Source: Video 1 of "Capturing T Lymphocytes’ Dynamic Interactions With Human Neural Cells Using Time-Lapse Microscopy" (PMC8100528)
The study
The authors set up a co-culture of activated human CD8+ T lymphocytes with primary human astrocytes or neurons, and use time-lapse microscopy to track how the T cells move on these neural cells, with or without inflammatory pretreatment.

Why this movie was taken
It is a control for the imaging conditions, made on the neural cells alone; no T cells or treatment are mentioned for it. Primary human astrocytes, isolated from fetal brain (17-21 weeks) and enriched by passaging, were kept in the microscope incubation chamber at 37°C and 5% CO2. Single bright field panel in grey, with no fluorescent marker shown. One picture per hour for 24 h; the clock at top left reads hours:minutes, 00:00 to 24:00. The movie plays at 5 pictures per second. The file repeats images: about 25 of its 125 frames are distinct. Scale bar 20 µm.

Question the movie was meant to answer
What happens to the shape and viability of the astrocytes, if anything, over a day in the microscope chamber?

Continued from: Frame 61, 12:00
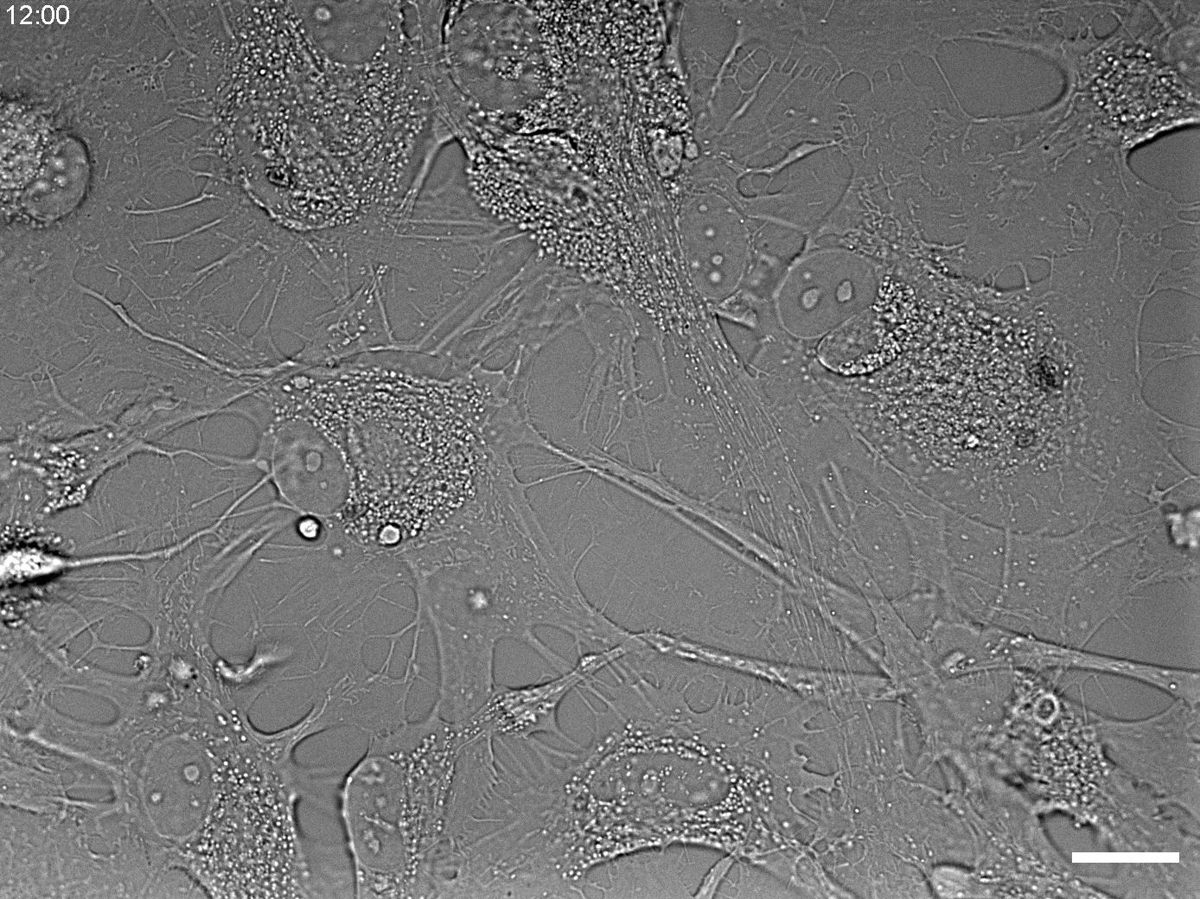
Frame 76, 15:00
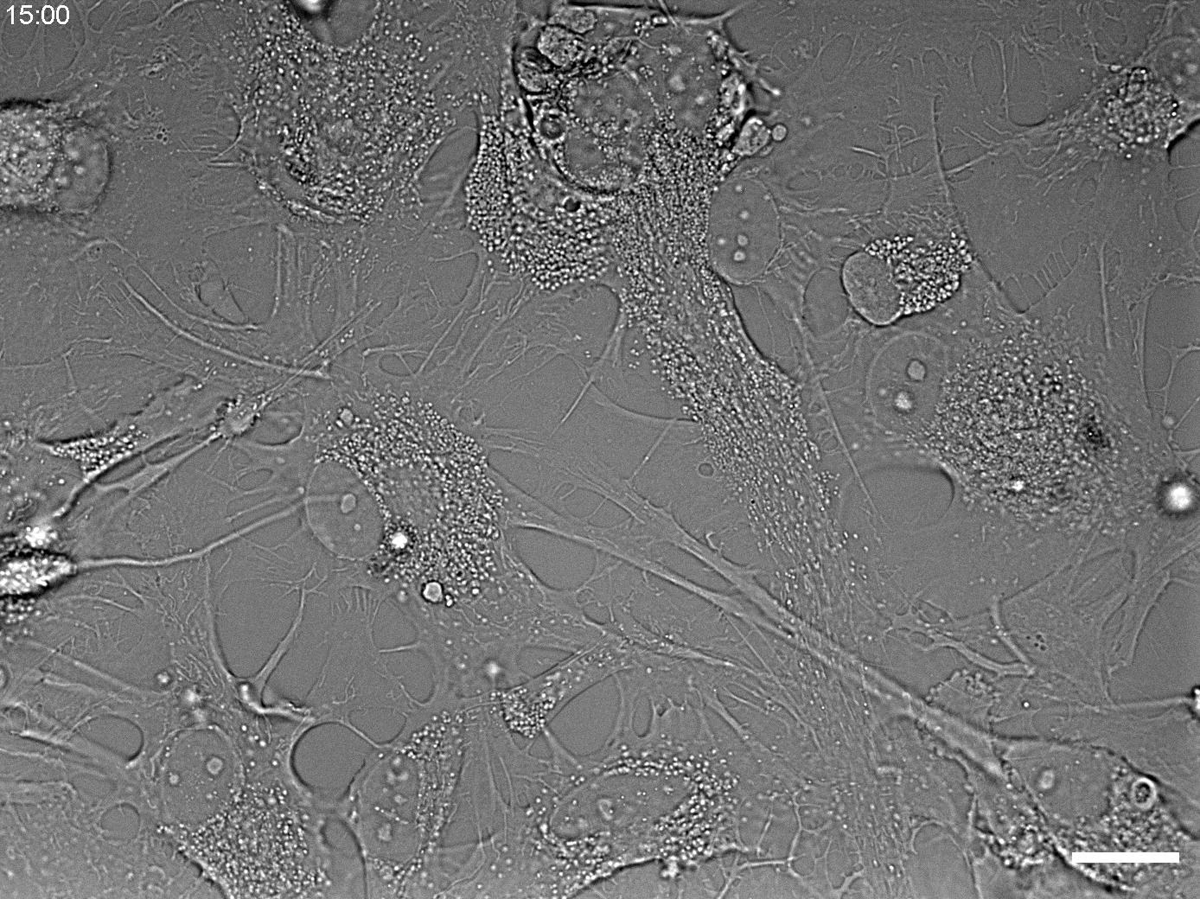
The astrocytes are still crawling and shifting their organelles, with no spread of death. The upper granular cell moved steadily into view, its nucleus advancing over 20 µm while its granules streamed about as far down the fibre bundle. This fits whole-cell migration plus transport or cytoplasmic flow. A second nucleus came into view beside the first from 13:00, above the same granule field, so this is one binucleate cell or two closely overlapping ones. Rounded bodies along its upper margin could be vacuoles, blebs or overlapping material, but both nuclei stay uncondensed.

Mostly after 13:00, the upper-right astrocyte carried its nucleus about 20 µm away, leaving the compact body alone with its smooth and granular parts. This strongly favours a separate small cell, though the smooth part could be a nucleus or a vacuole.

The right-hand neighbour moved about 25 µm farther off, fastest after 14:00, with its strand intact; the central nucleus again followed by 10 µm. The taut process crossing that strand vanished between 14:00 and 15:00, probably by releasing and recoiling.

The left-edge cell stays refractile but attached, so rounding has not progressed. At the right edge, a clumped body became compact and bright, possibly a dying or rounding cell, or debris.

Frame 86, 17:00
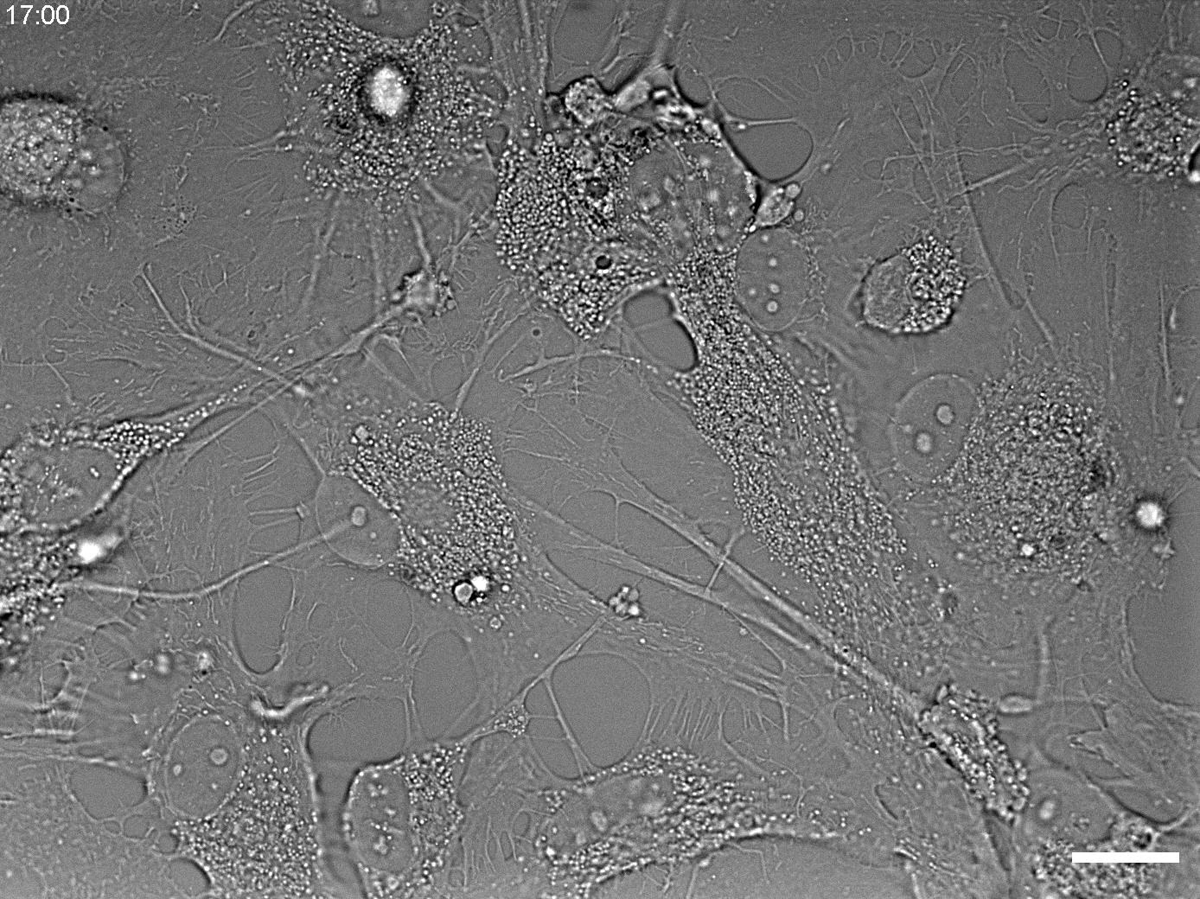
The astrocytes remain attached and are still sending out and drawing in processes. At the left edge, the refractile cell held its shape until 16:00, then became flatter and more granular by 17:00 while keeping its process. Respreading fits better than death, though part of it lies out of view. Beside it, another astrocyte has brought an intact nucleus into view and strung granules into a long process ending in a ruffled swelling. This is probably outgrowth with microtubule transport, although an overlapping cell could supply the tip.

The upper granular cell's nuclei have followed its granules, whose mass has compacted and widened as a concave gap opened beside its neck. The right-hand neighbour has nearly stopped. At 16:00 a knobbly, coarsely granular body about 30 µm long appeared beside its nucleus at the base of the strand, and it has stayed there, sharply bounded. Cargo peeled from the neighbour could form it, but its size and edge favour a small separate cell.

The changing patch below the central cell now joins the lower cell and has dwindled, so it was probably that cell's process, not the neighbour's. A refractile body has moved onto the upper-left cell, its identity unresolved. Clearly visible nuclei remain uncondensed.

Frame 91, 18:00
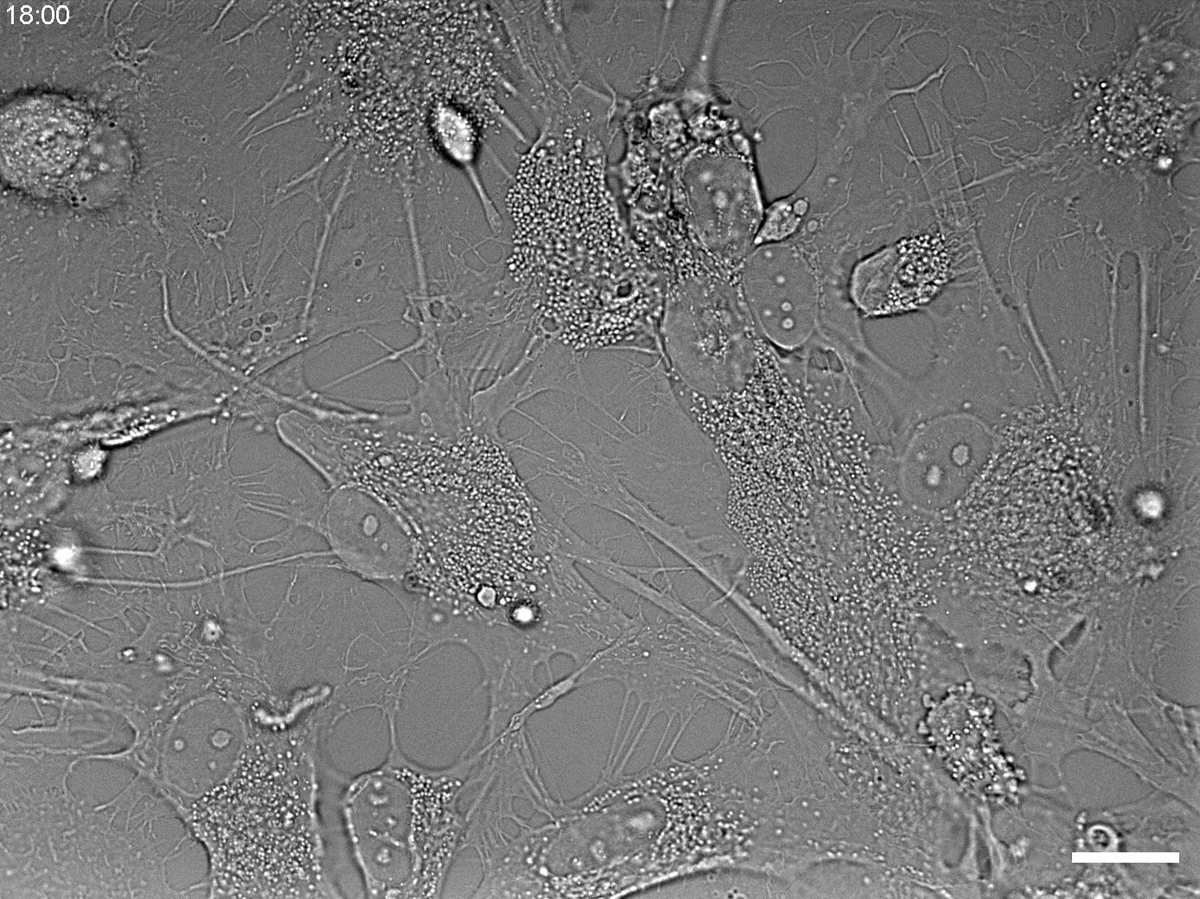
One astrocyte has driven its nucleus through a narrow part of the cell body. At 17:00 two nuclei overlapped above the granular neck; now one remains there, while a smooth nucleus lies about 25 µm farther down, where granules had been. The granule field has moved ahead of it, so the cytoskeleton is probably pulling or pushing the nucleus as the cell migrates. The gap beside the neck has been covered, and the other granule mass has parted from this cell.

The refractile body on the upper-left cell has become a teardrop with a process of about 13 µm. This favours a living, respreading cell over debris, though its identity with the earlier body is unproven.

The left astrocyte has withdrawn its long, ruffled process by tens of micrometres, so that outgrowth was transient. The knobbly body at the base of the strand has barely moved and keeps its sharp edge, again fitting a small separate cell. Clearly visible nuclei remain uncondensed.

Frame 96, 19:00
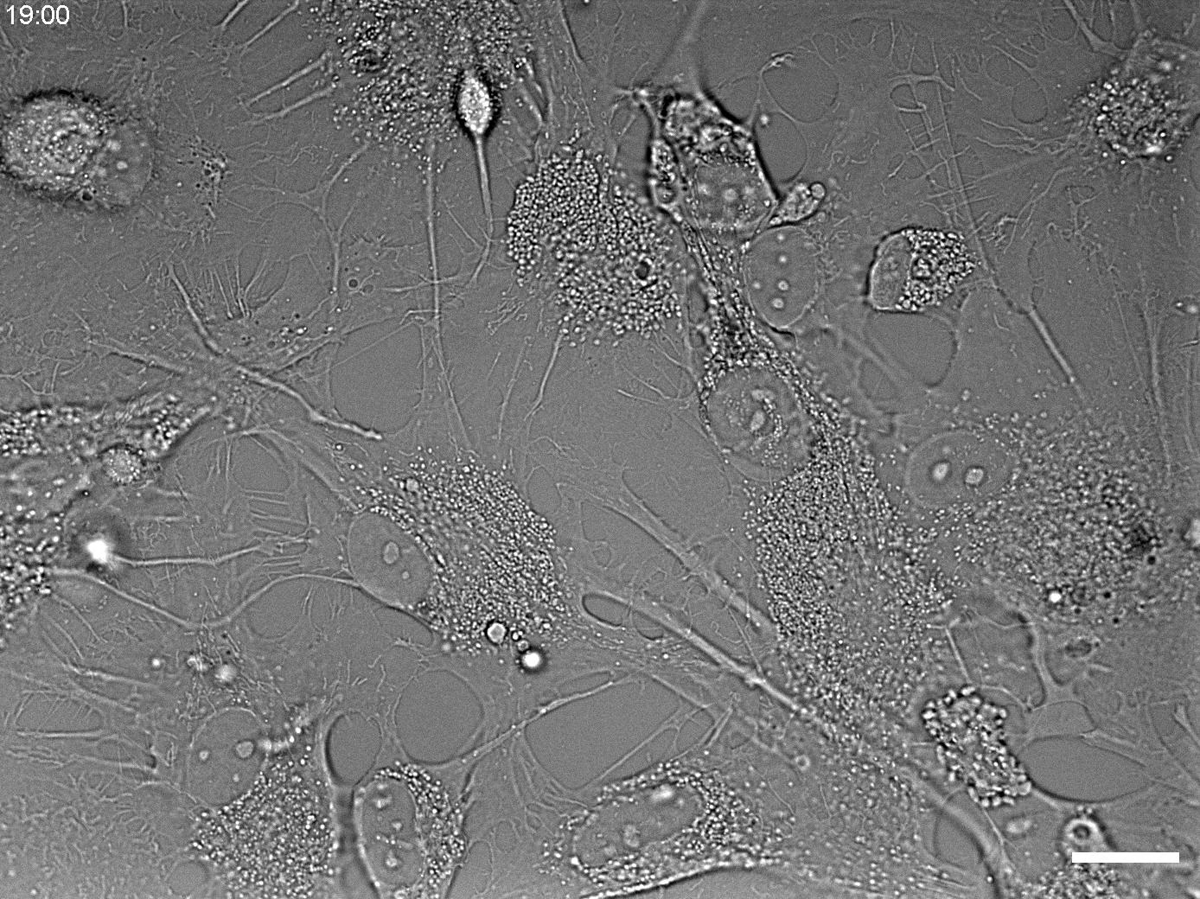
The astrocyte threading its nucleus through the neck has carried it about 17 µm farther, so this is sustained migration. The nucleus is intact and granules now line the narrow cytoplasm behind it, as they would if it were squeezing past its own organelles under cytoskeletal force. A gap has opened between this neck and the parted granule mass, while the vacuolated part above, which holds the other nucleus, has become more compact.

The teardrop cell has moved its body about 6 µm and its process has lengthened, so the tip is probably anchored while the body pulls away, although active outgrowth is possible. Either supports a living cell.

One strand between the central cell and its neighbour now ends in a hooked tip around a new gap near the central granules, so that tether is probably letting go. The left astrocyte has shortened its tapered, granule-bearing end into a blunter, broader one. The central cell's smooth blunt margin has given way to thin strands, and its nucleus has moved about 7 µm.

The body on the strand is now packed with coarse globules and shows no clear nucleus, so a dying cell becomes possible. Other visible nuclei remain uncondensed.

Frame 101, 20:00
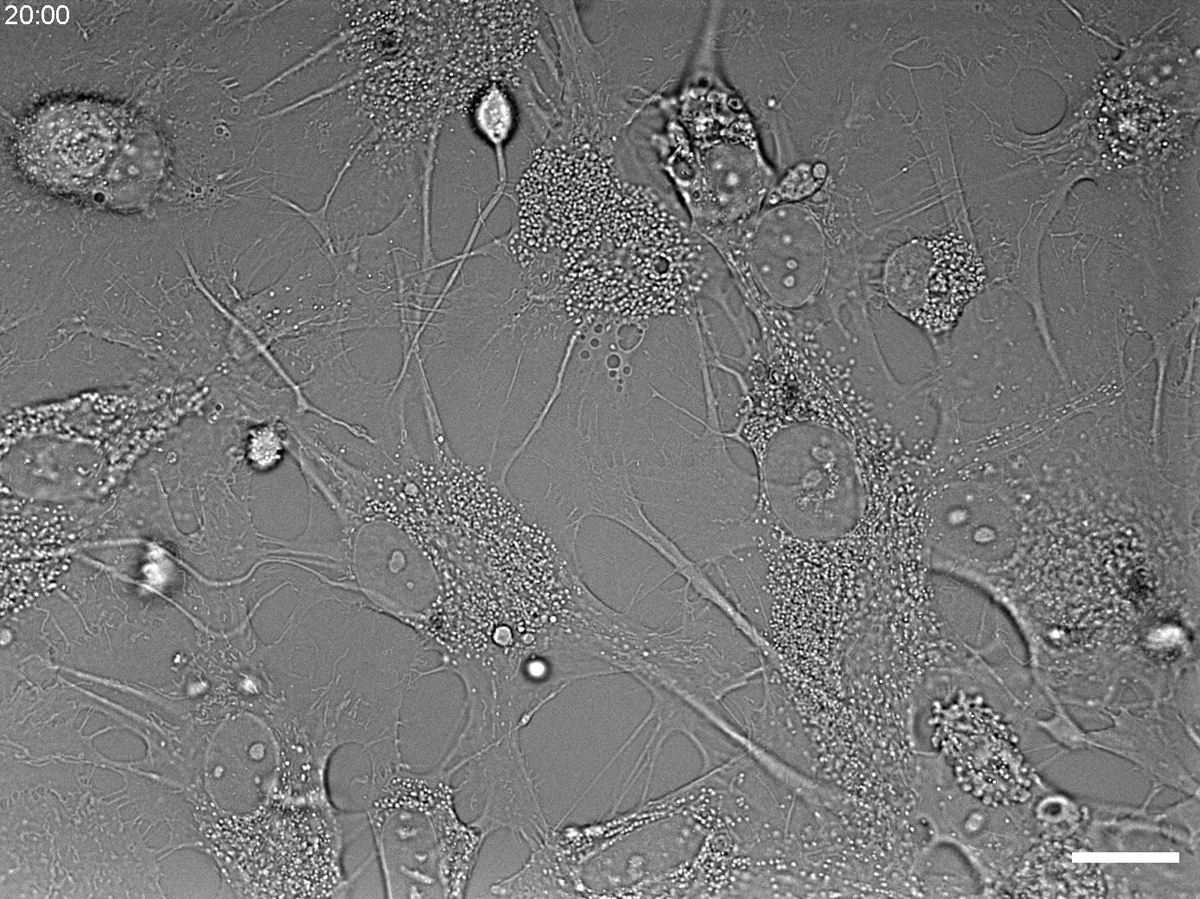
The migrating astrocyte is pulling its rear after its nucleus. The nucleus has advanced another 15 µm or so with its nucleoli intact, and granules that lined the neck have followed, leaving the neck thinner and a dense cluster just behind the nucleus. This looks like rear contraction and organelle transport, while branched strands at the margin probably mark adhesions still holding.

The neighbouring granular cell has clear, round vacuoles about 1–5 µm across beside its compacted granules, where there were none an hour ago. Macropinocytosis, the gulping of fluid by ruffles, could make them this fast; endosome swelling from stress is an alternative. No ruffles are visible.

The teardrop cell's process now reaches about 40 µm while its body moved only about 4 µm, so outgrowth fits better than the anchored tip I favoured, unless the far part is another cell's fibre. A round, globule-filled body about 7 µm across has left the left astrocyte and lies nearly 30 µm away, either crawling or loosely attached. The larger globule-packed body on the strand has barely moved and remains unresolved. Clearly visible astrocyte nuclei stay uncondensed.

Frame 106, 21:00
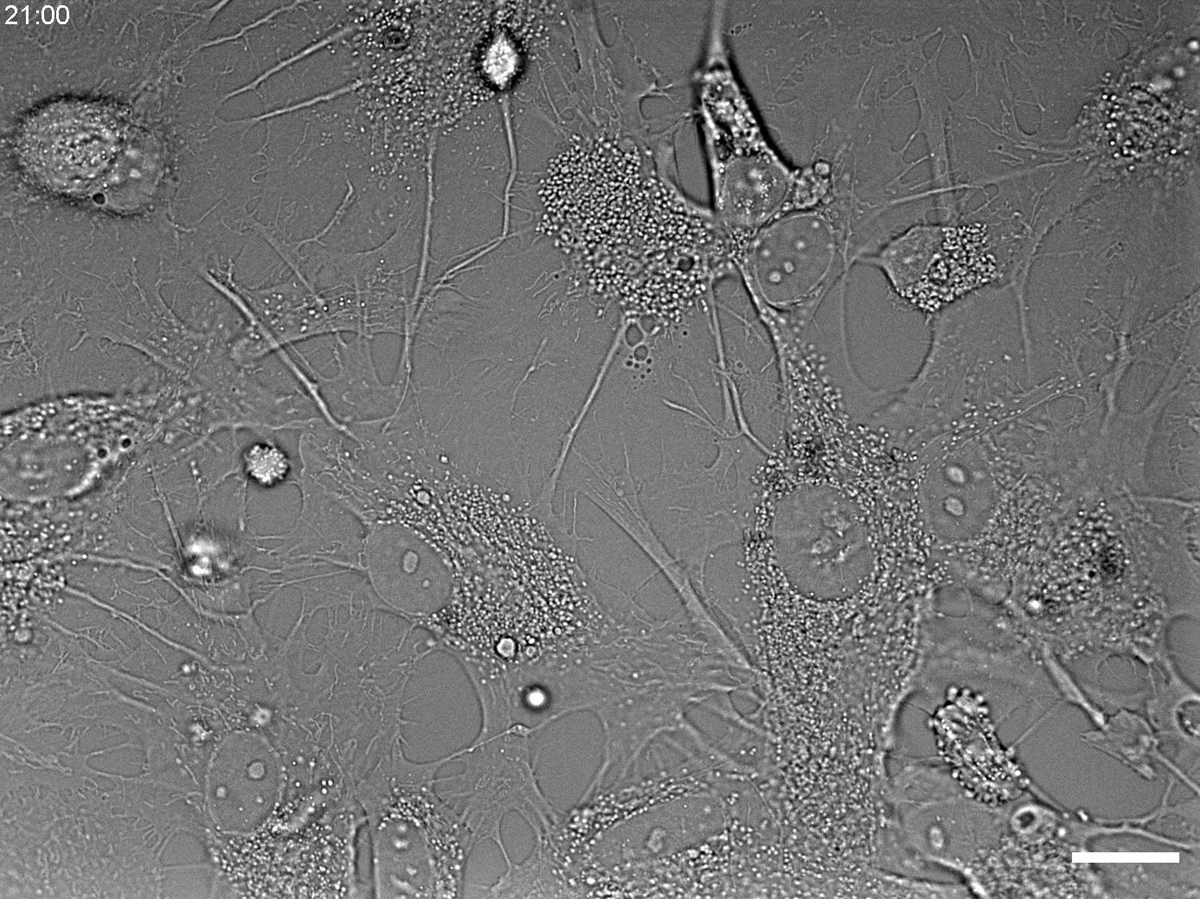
The migrating astrocyte is still drawing its rear along: its intact nucleus has moved another 11 µm or so, and the granule cluster has followed closely behind it. The neck is now a thin, taut strand. The vacuolated part at its upper end has narrowed into a spindle, with its own nucleus now at the mouth of the neck. It is probably stretched between its anchored upper process and this neck, although active contraction is possible.

The neighbour's clear vacuoles are at least as numerous as before but regrouped: three of about 3–4 µm now crowd against the granules, with smaller ones, some mere specks, beyond. The largest has shrunk from about 5 µm. Shrinking, fusing macropinosomes would look like this, but so would swollen endosomes, so their origin stays open.

The teardrop cell's body has moved about 10 µm away and its process now has a sharp bend, probably at an adhesion, so I return to the anchored-process reading over outgrowth. The two-part compact body has become angular with a pointed process, strengthening the case for a living cell.

At lower right, thin cytoplasm has withdrawn, opening a broad gap, and the globule-packed body has narrowed, its fate unresolved. Clearly visible astrocyte nuclei remain uncondensed.

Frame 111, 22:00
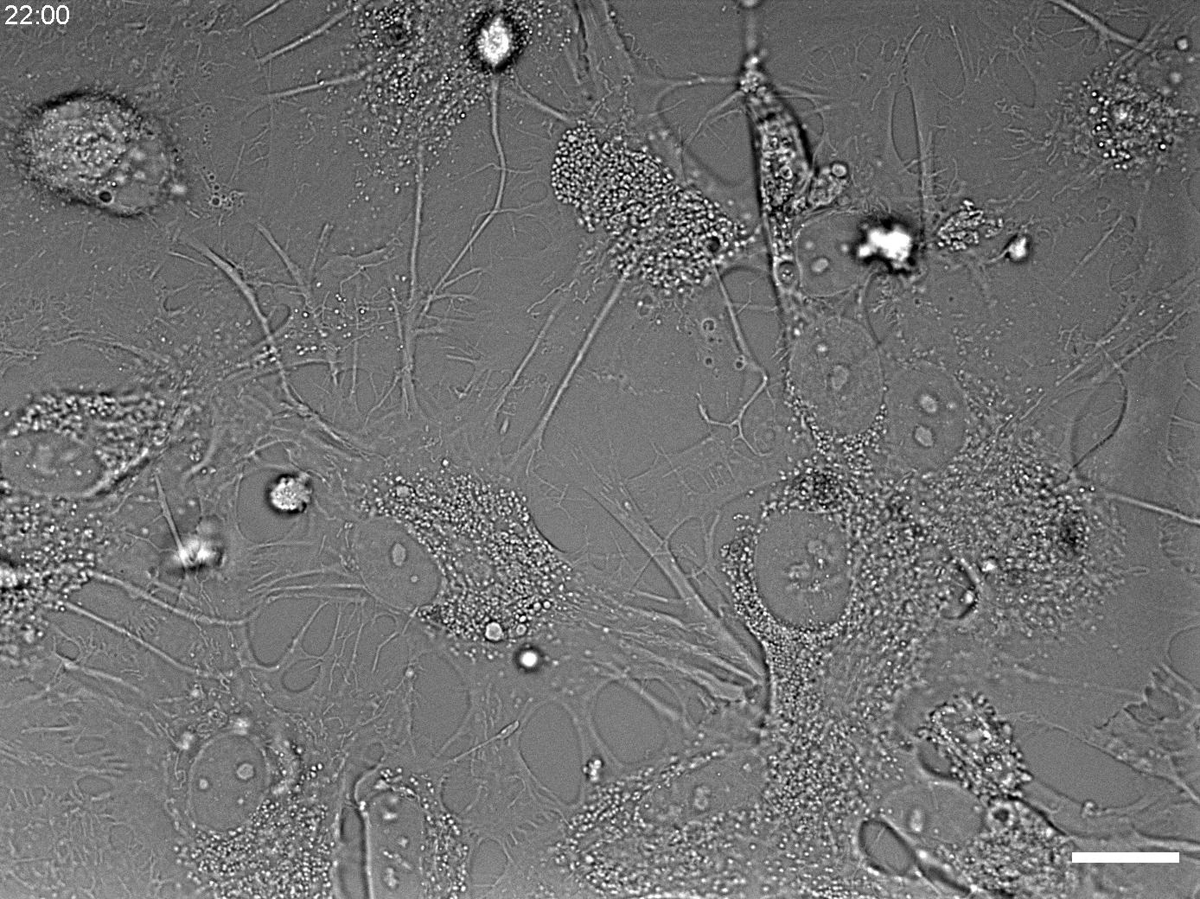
The vacuolated spindle has probably sent its nucleus down the thin neck. An hour ago that nucleus filled the spindle's lower end; now the spindle shows only vacuoles, one of them entering the neck, and a smooth nucleus lies some 35–40 µm farther down, cupped by granules that had lined the neck. The nearby nuclei are otherwise accounted for, so this is likely the same one. The spindle therefore looks like the trailing rear of a migrating cell: either a binucleate one or a second astrocyte following the first. The leading nucleus has slowed to about 6 µm, and the upper-right astrocyte has brought its two-nucleolus nucleus about 16 µm toward the newcomer.

The small two-part cell is probably dying, the clearest candidate for death so far. Its angular body has been replaced by a bright, lobed mass, a shrunken granular patch and a smaller bright piece about 10 µm beyond, with no intact outline around them. Apoptotic shrinkage and fragmentation would do this, though violent retraction from its adhesions, or floating debris landing there, could look similar. Its pointed process may have marked detachment rather than health. Clearly visible astrocyte nuclei remain uncondensed.

